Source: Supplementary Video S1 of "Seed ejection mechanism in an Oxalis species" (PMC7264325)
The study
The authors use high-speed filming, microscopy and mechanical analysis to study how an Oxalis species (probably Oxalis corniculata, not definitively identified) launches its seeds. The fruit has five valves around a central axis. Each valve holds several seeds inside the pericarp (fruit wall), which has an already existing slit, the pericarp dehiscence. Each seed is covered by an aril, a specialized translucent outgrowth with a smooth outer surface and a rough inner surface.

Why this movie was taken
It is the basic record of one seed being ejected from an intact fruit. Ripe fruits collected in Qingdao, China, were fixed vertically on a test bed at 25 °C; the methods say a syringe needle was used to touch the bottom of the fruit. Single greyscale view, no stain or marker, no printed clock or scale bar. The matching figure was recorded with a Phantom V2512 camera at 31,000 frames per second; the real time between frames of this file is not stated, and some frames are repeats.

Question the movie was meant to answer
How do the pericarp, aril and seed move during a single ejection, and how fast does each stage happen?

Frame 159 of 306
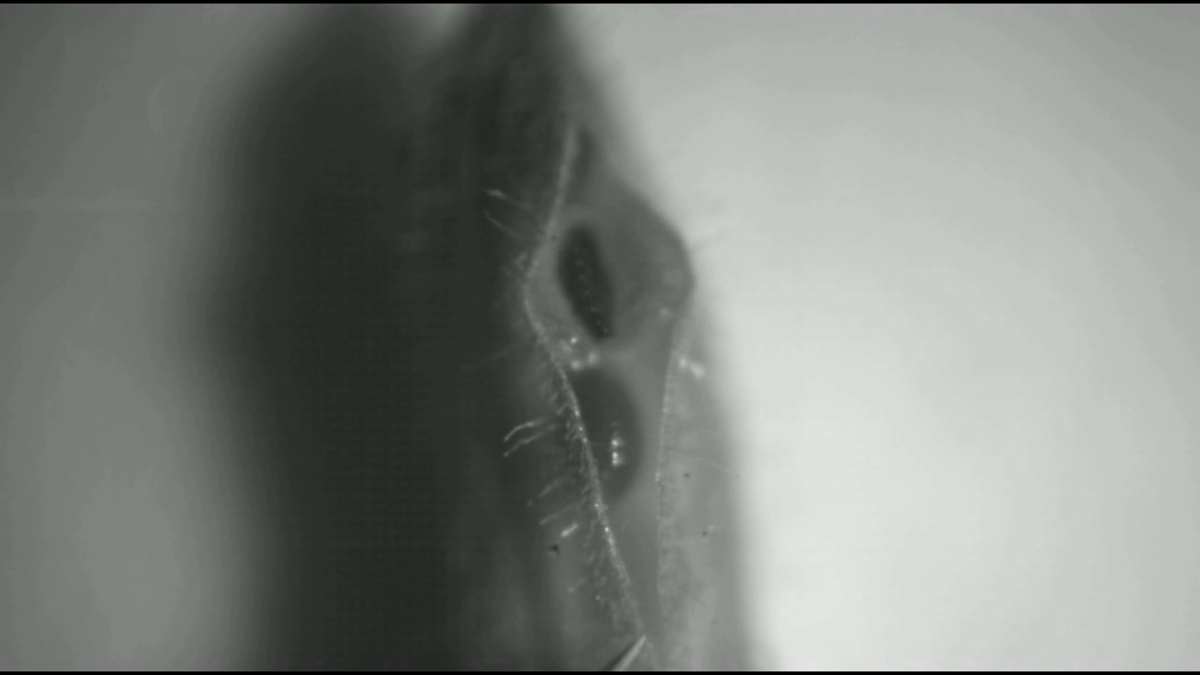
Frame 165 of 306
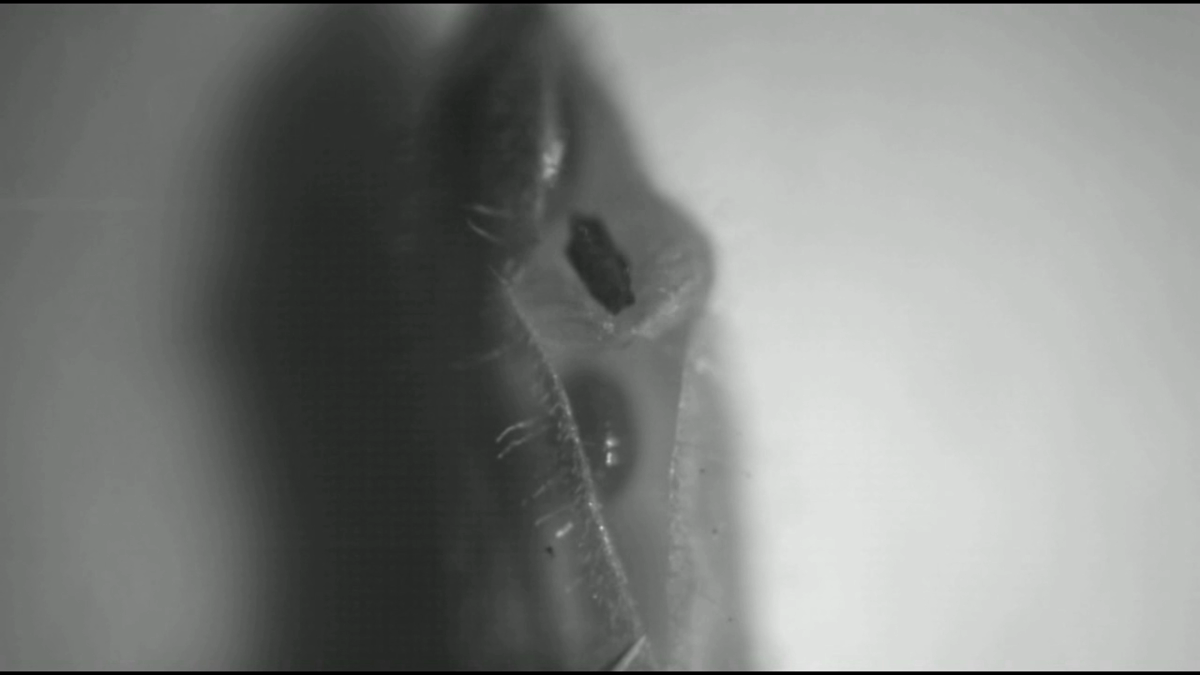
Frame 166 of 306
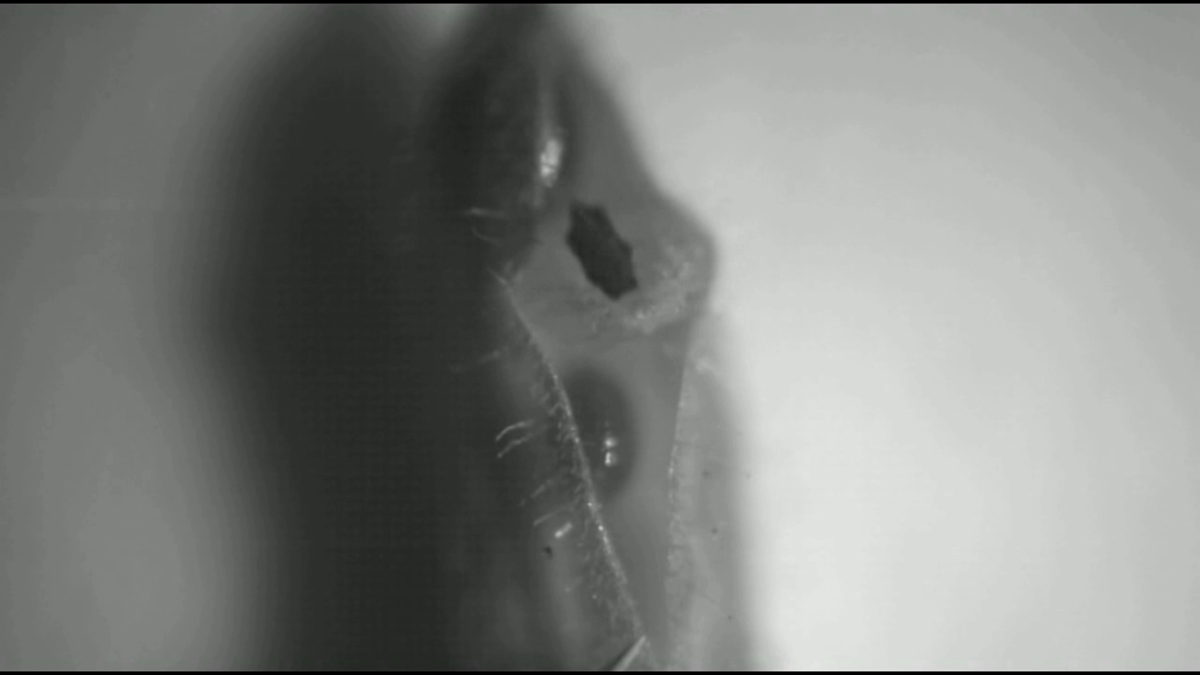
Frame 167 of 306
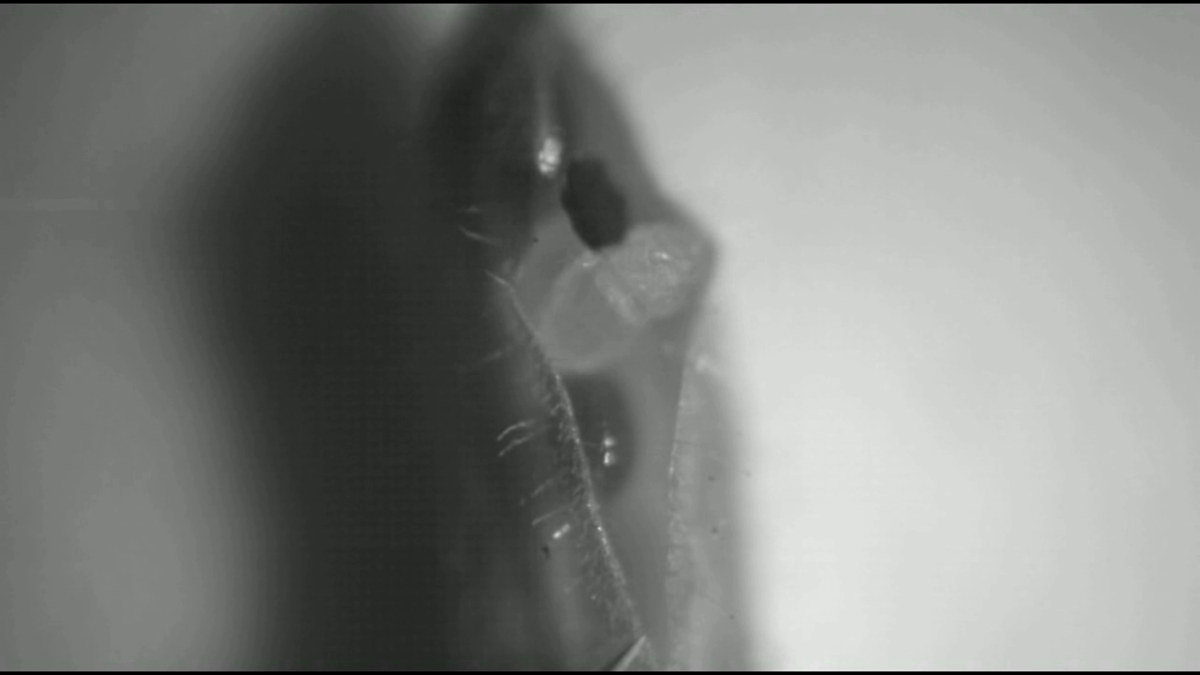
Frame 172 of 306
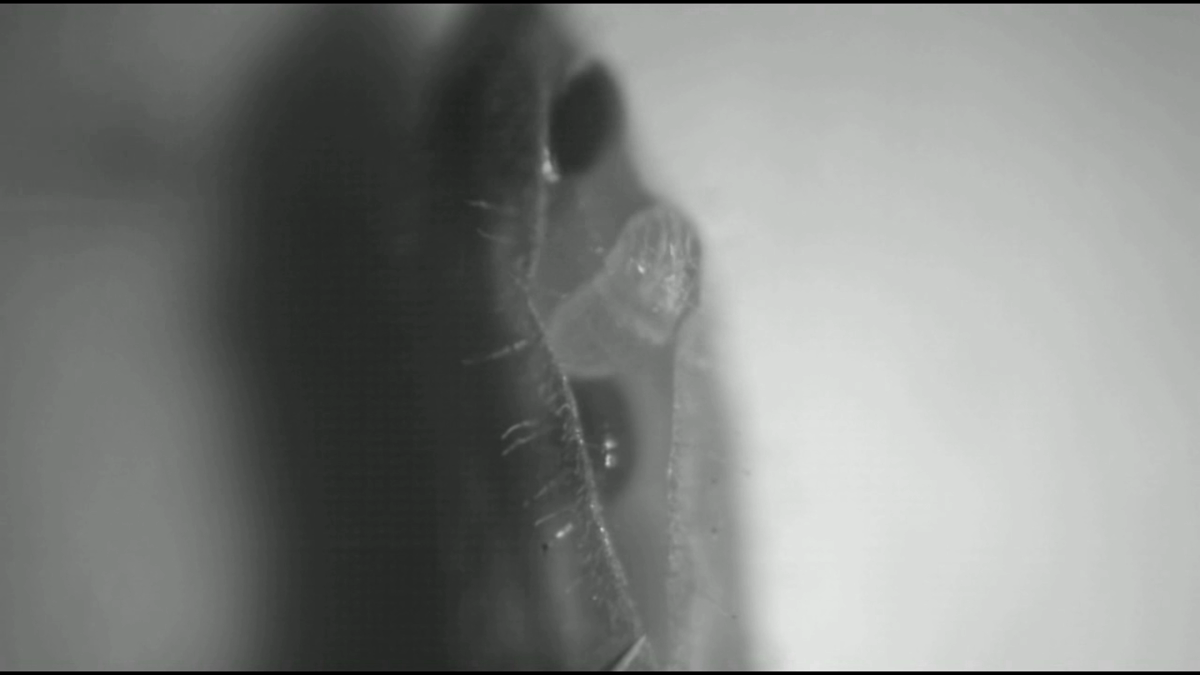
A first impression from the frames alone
The seed's projected rotation reverses as the aril changes shape. During the slow opening the seed tilts progressively, its tip-side end leaning toward the hairy lip (159-166). At 167, when the two lobes appear, that tilt is already smaller, and by 172-176 the seed leans the opposite way. The earlier notes say it spins but do not treat this as a change in rotation sense. Inference: torque acts in two stages. Uneven early deformation of the aril tips the seed one way, then the abrupt off-centre push on its lower end swings it the other way. That would make flight spin a product of aril asymmetry. A three-dimensional turn or a roll of a flattened seed could mimic part of this in a single view.

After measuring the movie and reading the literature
Launched seed's tilt reverses; cause stays open
In one filmed launch, an Oxalis seed seems to tilt one way and then swing the other way, but the flat seed is also turning out of the picture plane, so a single view cannot tell whether its spin truly reversed.

The question that matters, whether the seed's spin truly reverses, cannot be settled: it needs two views of one launch, and each of the two trackable launches has one.

What is seen is firm. As the Oxalis aril curls, the seed tips its upper end toward the hairy lip; when the aril snaps inside out, the seed swings back past vertical and leaves leaning the other way. The angle runs 9° at frame 155, 26° at 166, 22° at 167, 8° at 170, -4° at 171 and about -23° at 173. Repeated frames do not cause it, but hide one camera frame just before 167.

The seed is flat, and its outline changes as well: it shortens from 115 to 88 px, then lengthens, while widening from 37 to 54 px. It is therefore turning in depth, and the lean of a foreshortened axis can reverse while the body keeps turning one way. A one-direction rotation about one axis, slow then faster, follows the reversal with 1.70 px error.

Other fits go against that reading. Letting the rotation change at the snap gives 0.96 px, and the best such solution reverses the view-axis component; another, without reversal, gives 1.06 px. Fitted separately, the frames before and after the snap prefer opposite senses, though with inconsistent seed sizes. The threshold scatter of 1.81 px is partly systematic, so it is a generous error bar.

The isolated aril-seed unit in S2 also shows projected reversals, at frames 158, 221 and 255. Only the last is with the seed visibly clear of the aril, and the rise before it is only 3°. Steady rotation fits 243-300 at 0.97 px, consistent with projection, although I did not print the fitted angles. S2 as a whole does not fit one steady rotation (5.21 px), so spin changes around release.

I put three-dimensional tumbling without a needed reversal at about 55%, and a true reversal at about a third. Off-centre push and aril asymmetry are untested. S3 and S4 could not test this.

The paper's Fig. 1b prints the change of lean, but the text read and keyword searches contain no account of rotation, and Fig. 1c draws a symmetric push. What remains new is modest: in two launches the seed turns in depth while being ejected, and the printed lean should not be read as a planar swing.

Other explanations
(a) True two-stage turning with the view-axis sense reversed at snap (first reader): about 33%. For: best two-phase fit (0.96 px), opposite signs in separate fits, coincidence with the aril snap. Against: a no-reversal two-phase fit is nearly as good (1.06 px) and uses as many parameters; one view.
(b) Pure in-plane swing: under 3%. Excluded for a rigid seed by length and width changes.
(c) Pure roll about the long axis: about 4%. Explains widening but not shortening from 115 to 88 px.
(d) Lip or tissue contact turning the seed: about 4%. The seed passes beside the bright spot on the lip at 167-172; S2 reverses without pericarp, so a lip is not required, but its effect in S1 is untested.
(e) Repeats, splicing or segmentation: about 1%.

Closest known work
Nearest opened: PMC7264325, the source: same ejection, snap stage and speeds; Fig. 1b shows the lean change; no seed rotation discussed. What is left is measured angle and outline series and the warning about projection. PMC11648854, squirting cucumber (keyword search inside only): ballistic seeds, no match for spin, tumbl, seed rotat, seed orientation or angular velocity. PMC4930488 (Cardamine) and PMC11904313: not opened, title and opening only. From memory, untested and not found in PMC searches: Ruellia backspin and witch-hazel seed spin; if recalled correctly, spinning launched seeds are a known kind.

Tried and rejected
No S1 spin rate is claimed: fits jump among axes, scales and rates. One steady rotation over S2 149-335 rejected (5.21 px). S2 149-219 alone fits at 1.09 px with free dimensions, but with an unnatural seed shape (width above length), and 1.73 px with fixed shape. A free-increment one-direction fit of S1 reaches 1.43 px but is very flexible. S2 before about frame 130 not used: the aril hides the seed. Withdrawn from my first report: that S2 proves projection alone makes the reversal.

